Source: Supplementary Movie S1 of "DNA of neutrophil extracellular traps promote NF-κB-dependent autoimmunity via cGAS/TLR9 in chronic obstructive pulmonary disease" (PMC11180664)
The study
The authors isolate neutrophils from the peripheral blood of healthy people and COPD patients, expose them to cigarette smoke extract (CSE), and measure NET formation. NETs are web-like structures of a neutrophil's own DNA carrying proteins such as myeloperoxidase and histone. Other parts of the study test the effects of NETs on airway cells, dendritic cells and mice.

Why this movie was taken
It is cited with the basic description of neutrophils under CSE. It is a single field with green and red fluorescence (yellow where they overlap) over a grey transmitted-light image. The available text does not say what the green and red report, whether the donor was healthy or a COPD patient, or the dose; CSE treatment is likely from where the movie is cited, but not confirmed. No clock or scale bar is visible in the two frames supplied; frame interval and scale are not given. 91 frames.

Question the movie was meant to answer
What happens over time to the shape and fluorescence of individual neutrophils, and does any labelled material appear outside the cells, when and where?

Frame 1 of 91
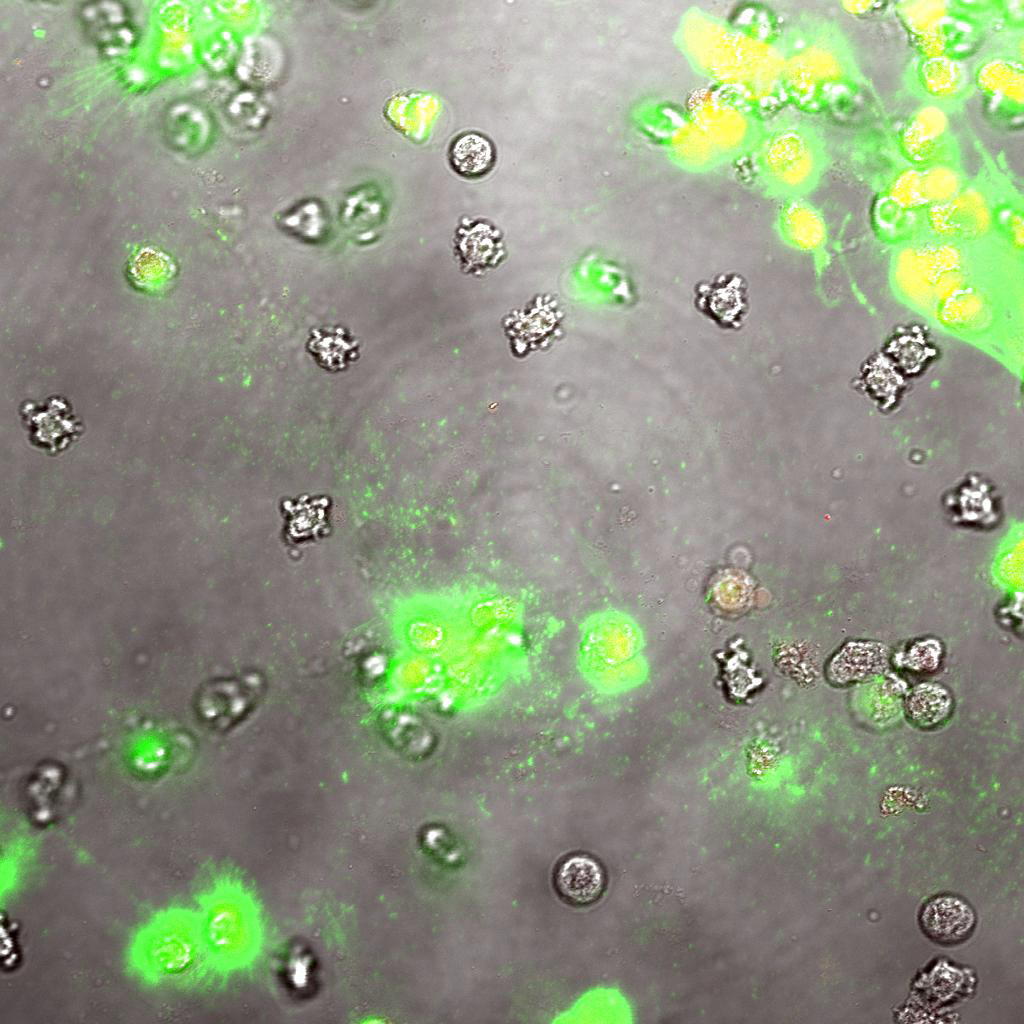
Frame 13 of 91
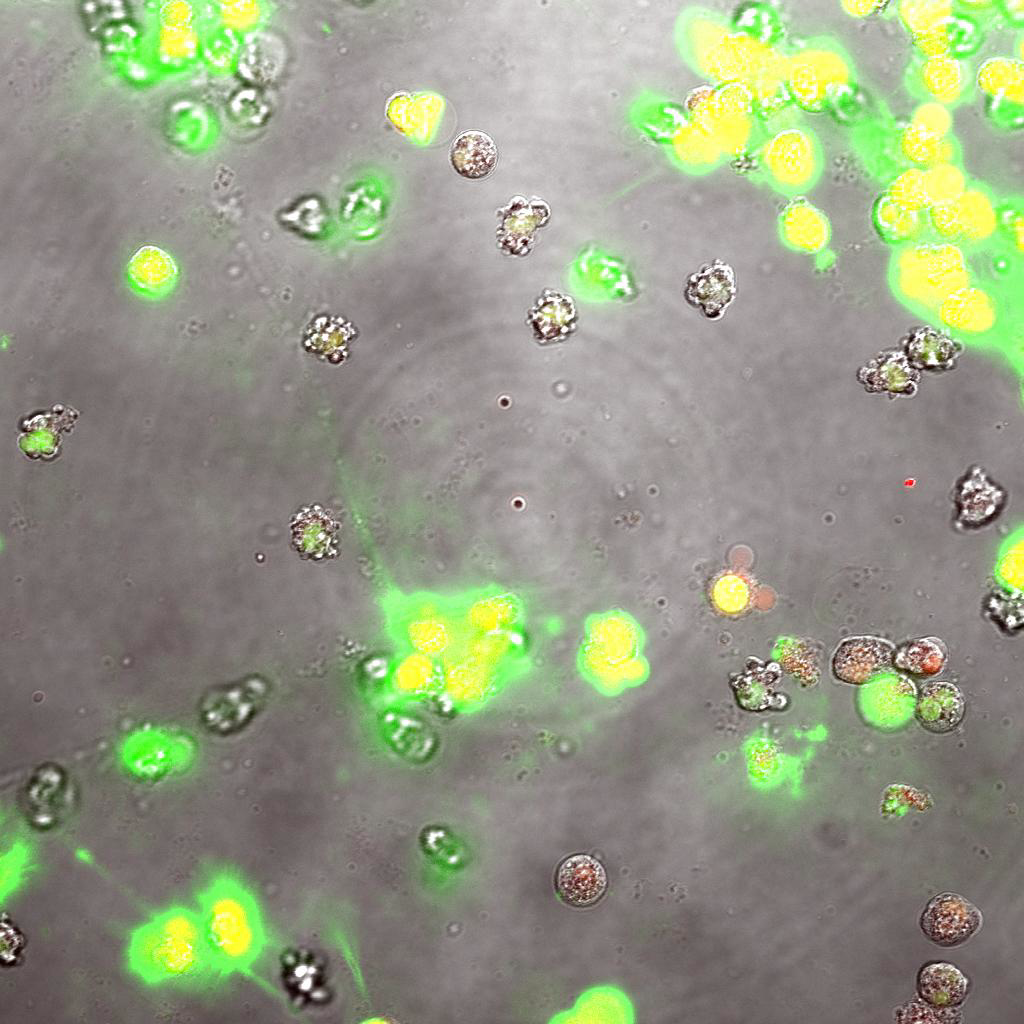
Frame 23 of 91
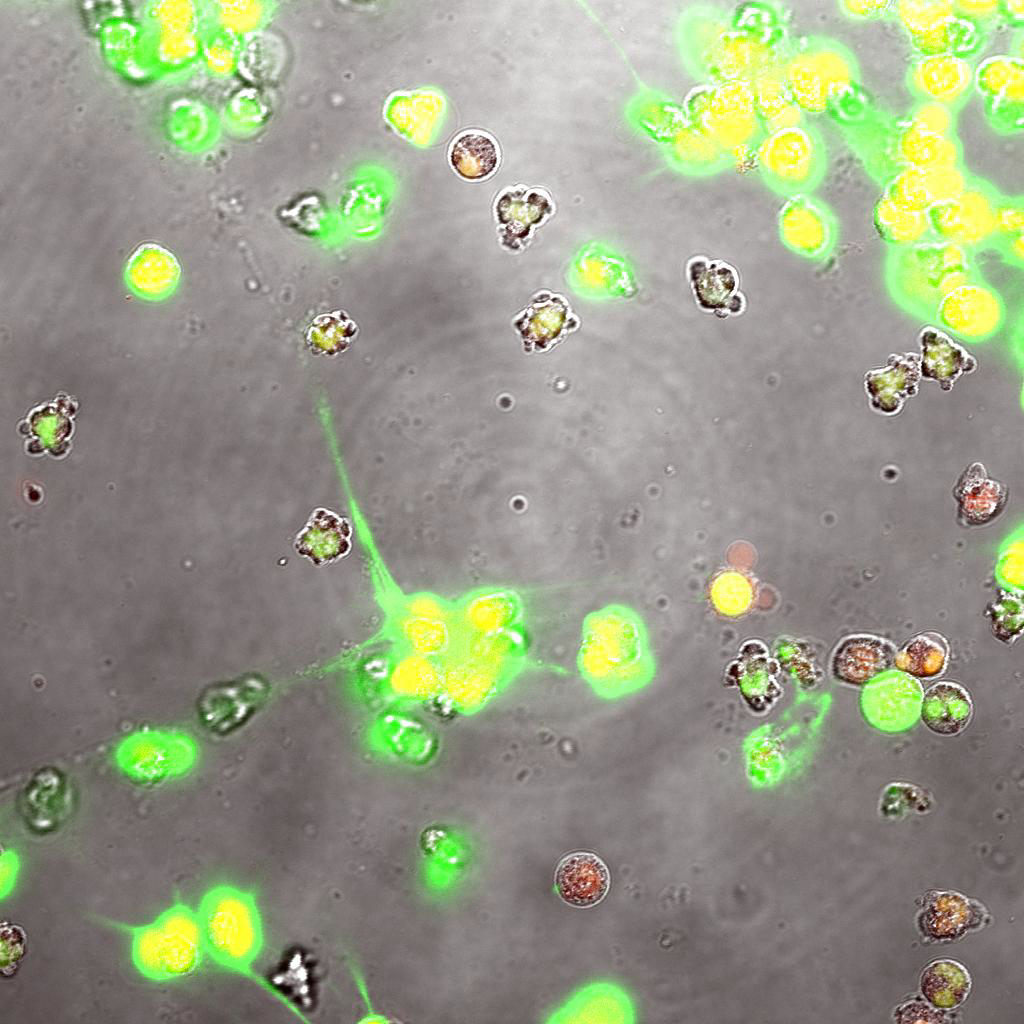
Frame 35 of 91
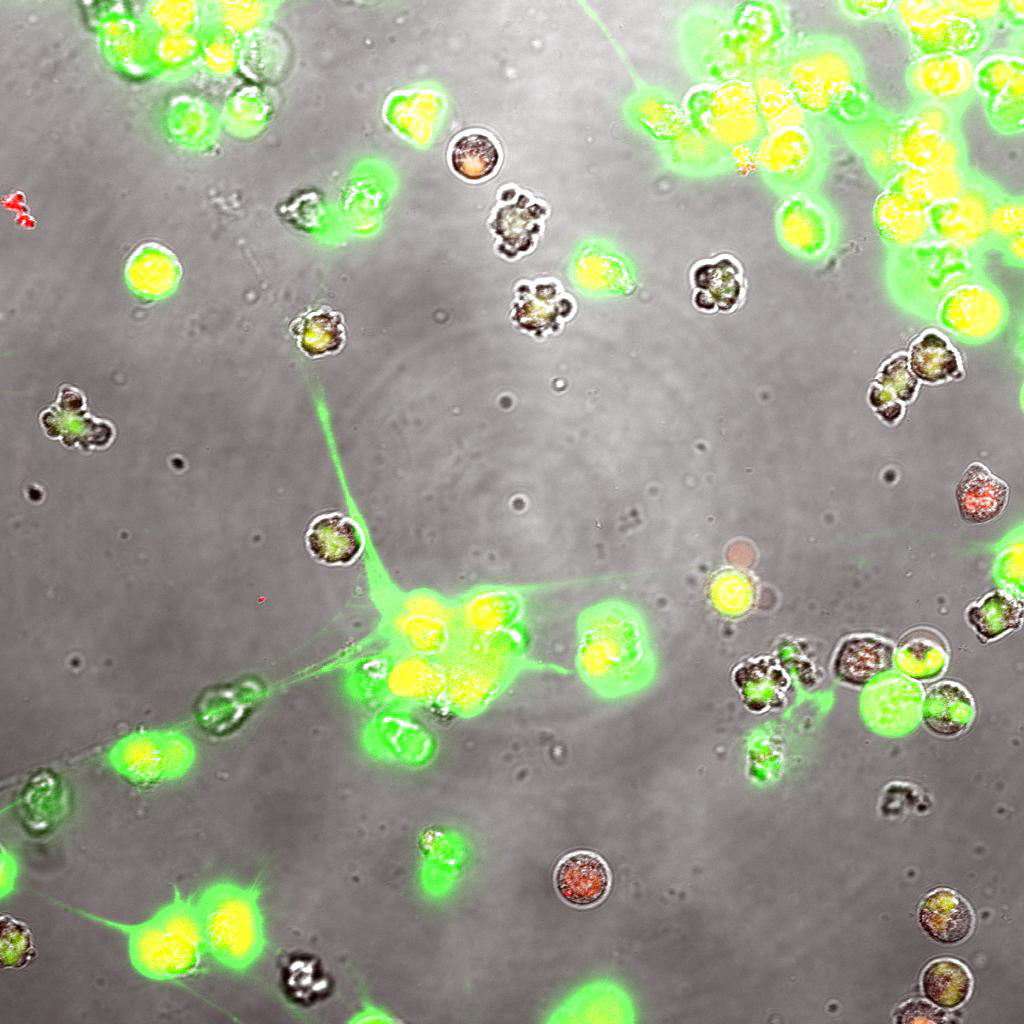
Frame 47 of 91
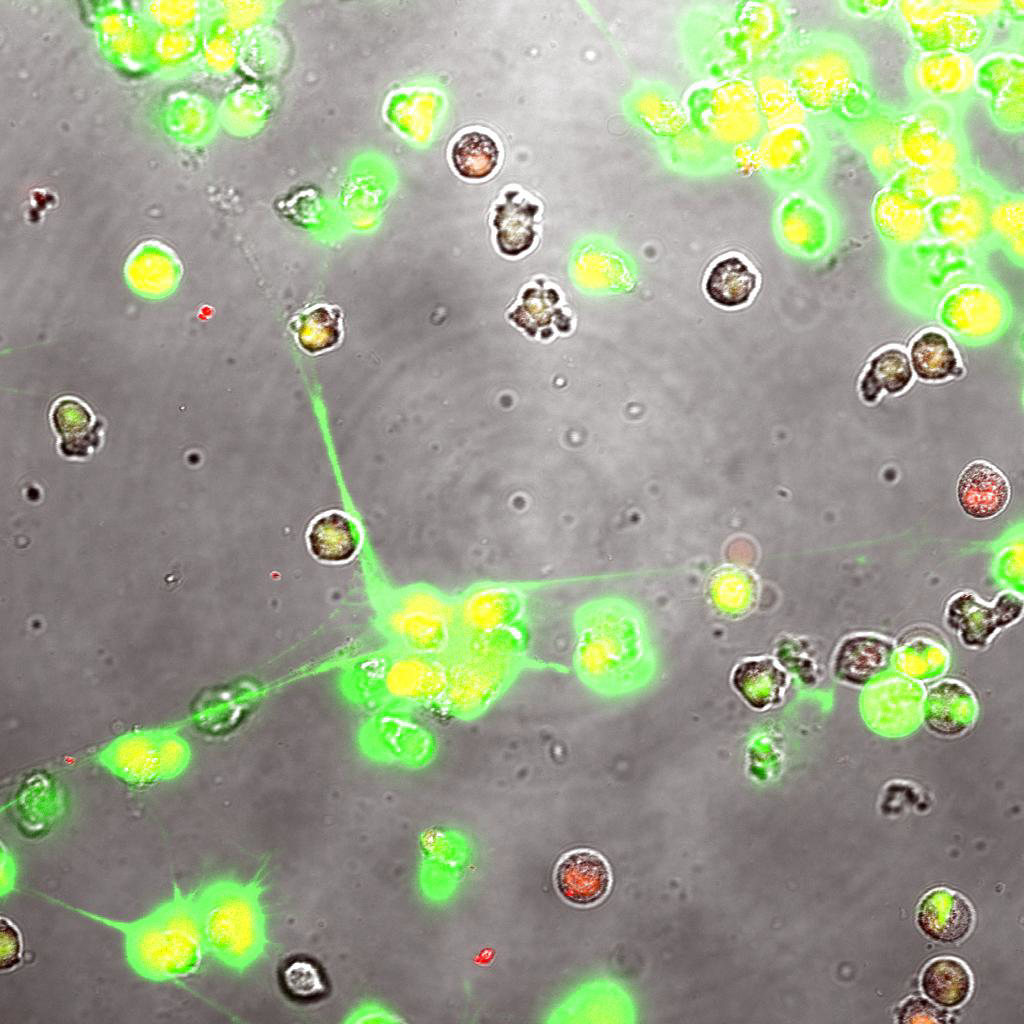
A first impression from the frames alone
Cells strung along one strand move together away from the central cluster. Seen: the pinched cell, the bright two-part cell and the left-edge cell all shift outward along the strand, by roughly half a cell diameter. The central cluster moves much less and the frayed pair hardly moves. The cells at the long upper strand also shift left, while two free neutrophils (left-edge knobby cell, isolated upper-right cell) move right, so stage drift or uniform flow does not explain it easily. Inference: extracellular strands may be load-bearing cables that pull dead cells toward an anchor outside the field, by elastic recoil, adhesion to something moving, or drag on a floating part of the network. The earlier notes reported the upper strand's shift but not this collective displacement.

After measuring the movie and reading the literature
Cells on one DNA-like strand slide outward together
In one movie of dying neutrophils, the three cells strung on one extracellular strand slide together along its line for half to two-thirds of a cell width while objects resting on the glass stay still; what moves them was not tested.

The cause of the movement described here is untested: no strand was cut, no DNase or tracer beads were used, the left anchor is out of view, and there is one movie with no control. The movement itself is real.

Neutrophils in this field are joined by fluorescent strands. The first reader saw three cells on one strand shift together away from a central clump. Tracking confirms it for 3 of 3 cells. After removing a drift of about 4 pixels shared by 8 of 8 settled objects (scatter 1.2 pixels), the cells move 29, 34 and 38 pixels over frames 30-91, within 1-4 degrees of the strand, about half to two-thirds of a round cell's width. They speed up and slow down together (correlations 0.83-0.94) along smooth parallel paths. A second method agrees and recovers an injected shift. The reader's refuting test, debris or the frayed pair moving the same way, comes out negative.

The clump does not merely lag. Its left edge follows by 12 pixels, its right side moves 5.5 pixels the other way, and it spreads by 8-13%. The gap between clump and chain widens 11%; the chain lengthens 4%. So the chain, strand and near side of the clump behave as one coupled structure.

The force is inference. A pull from beyond the left edge fits the farthest cell moving most. Several measurements speak against a general cable rule. Of 8 cells I saw linked by strands, 5 move clearly and 3 do not: the frayed pair and a satellite cell, which moves 2.5 pixels and ends nearer the clump. Two cells with no strand seen move 15 and 23 pixels. One upper-left distance shrinks by 4.6%. The clump's near-isotropic spread suits swelling, and flow above the glass is not excluded, because my particle test had no positive control. Early outward motion overlaps refocusing. I therefore put outside tension at 0.3, about level with swelling and flow.

The parts of the paper I examined (Figs 1 and 2, text passages, supplement text) do not report displacement; Fig. 1a shows only fixed strung cells. Supplementary figure images and Figs 3-8 were not viewed. The supplement links the movie to CSE and MitoSOX, but I found no green dye, timing or scale.

The nearest paper opened describes chromatin swelling inside single neutrophils. Nine searches of titles and abstracts found no measured strand-aligned displacement of linked neutrophils. Cutting a strand with a laser, with beads at the same height to measure flow, would decide.

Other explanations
1. Swelling or relaxation of the network itself, about 0.3. For: near-isotropic cluster strain of about 12% (R2 0.93); roughly outward motion of network objects (4.5%, R2 0.69). Against: uneven strain (4% in the chain, 11% in the gap); two distances shrink by about 5%; a slack, lengthening strand should bend. Not excluded.
2. Slow flow or convection dragging material above the glass, about 0.3. For: would also move cells with no visible strand, and objects on the glass would be spared. Against: groups move in different directions and two free neutrophils move right. My particle-linking test showed no leftward or outward drift, but it had no positive control and counts for little. Not excluded.
3. Stage drift, excluded: about 4 px, measured on 8 of 8 settled objects.
4. Focus-dependent lateral shift or magnification change, about 0.05. Against: most motion follows the main visible refocusing, and glass-level objects at similar radius stay still. For: early outward motion in frames 1-30 coincides with refocusing. No z-stack exists to close this.
5. Crawling by the chain cells, about 0.05: unlikely, as the three move in step and keep spacing to within about 4%.

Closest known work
Nearest opened: PMC6138659 (passages), chromatin swelling drives rupture of single NETosing neutrophils. Same: chromatin swelling as a mechanical force. Differs: before release, one cell at a time; nothing in the passages on strand-linked cells moving. Left as new: the measured, strand-aligned shift of three linked cells and the spread of their cluster; its cause is not established.
PMC9800590 (passages): NETs raise viscosity under imposed flow; cites DNA stretching by flow. Differs: bulk rheology, no cell chains.
PMC4389265 (passages): NETs anchored to vessel walls via VWF. Differs: no strain or displacement in the passages read.
PMC9959986 (passages): time-lapse detachment and gathering of artificial DNA-histone meshes. Differs: no cells; degradation assay.
PMC7014225 (passages): cytonemes versus NETs; no matching motion in the passages.
PMC5423591 (opened by keyword only, no matches): live NETosis imaging.
PMC6781793, PMC10980821 (listing only, not opened): substrate adhesion and NETosis; NETosis spread in clusters.

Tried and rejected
Stage drift: rejected by 8 of 8 settled objects. Tracker bias: injected shift recovered, second grid method agrees. Focus or magnification change: judged unlikely, not fully closed for frames 1-30. Flow from small particles: inconclusive. Uniform outward expansion: explains 69% of network motion, so neither confirmed nor excluded. Strand brightness: at one column (x=310) it rose to 90 then fell to 51, and the upper strand also dimmed late; stretch, bleaching and focus cannot be told apart, so not used. Discarded as tracking failures: one grid arrow near (680,240) and template tracks of blebbing free cells and small dots; free cells re-tracked by centroid. One run returned nothing.

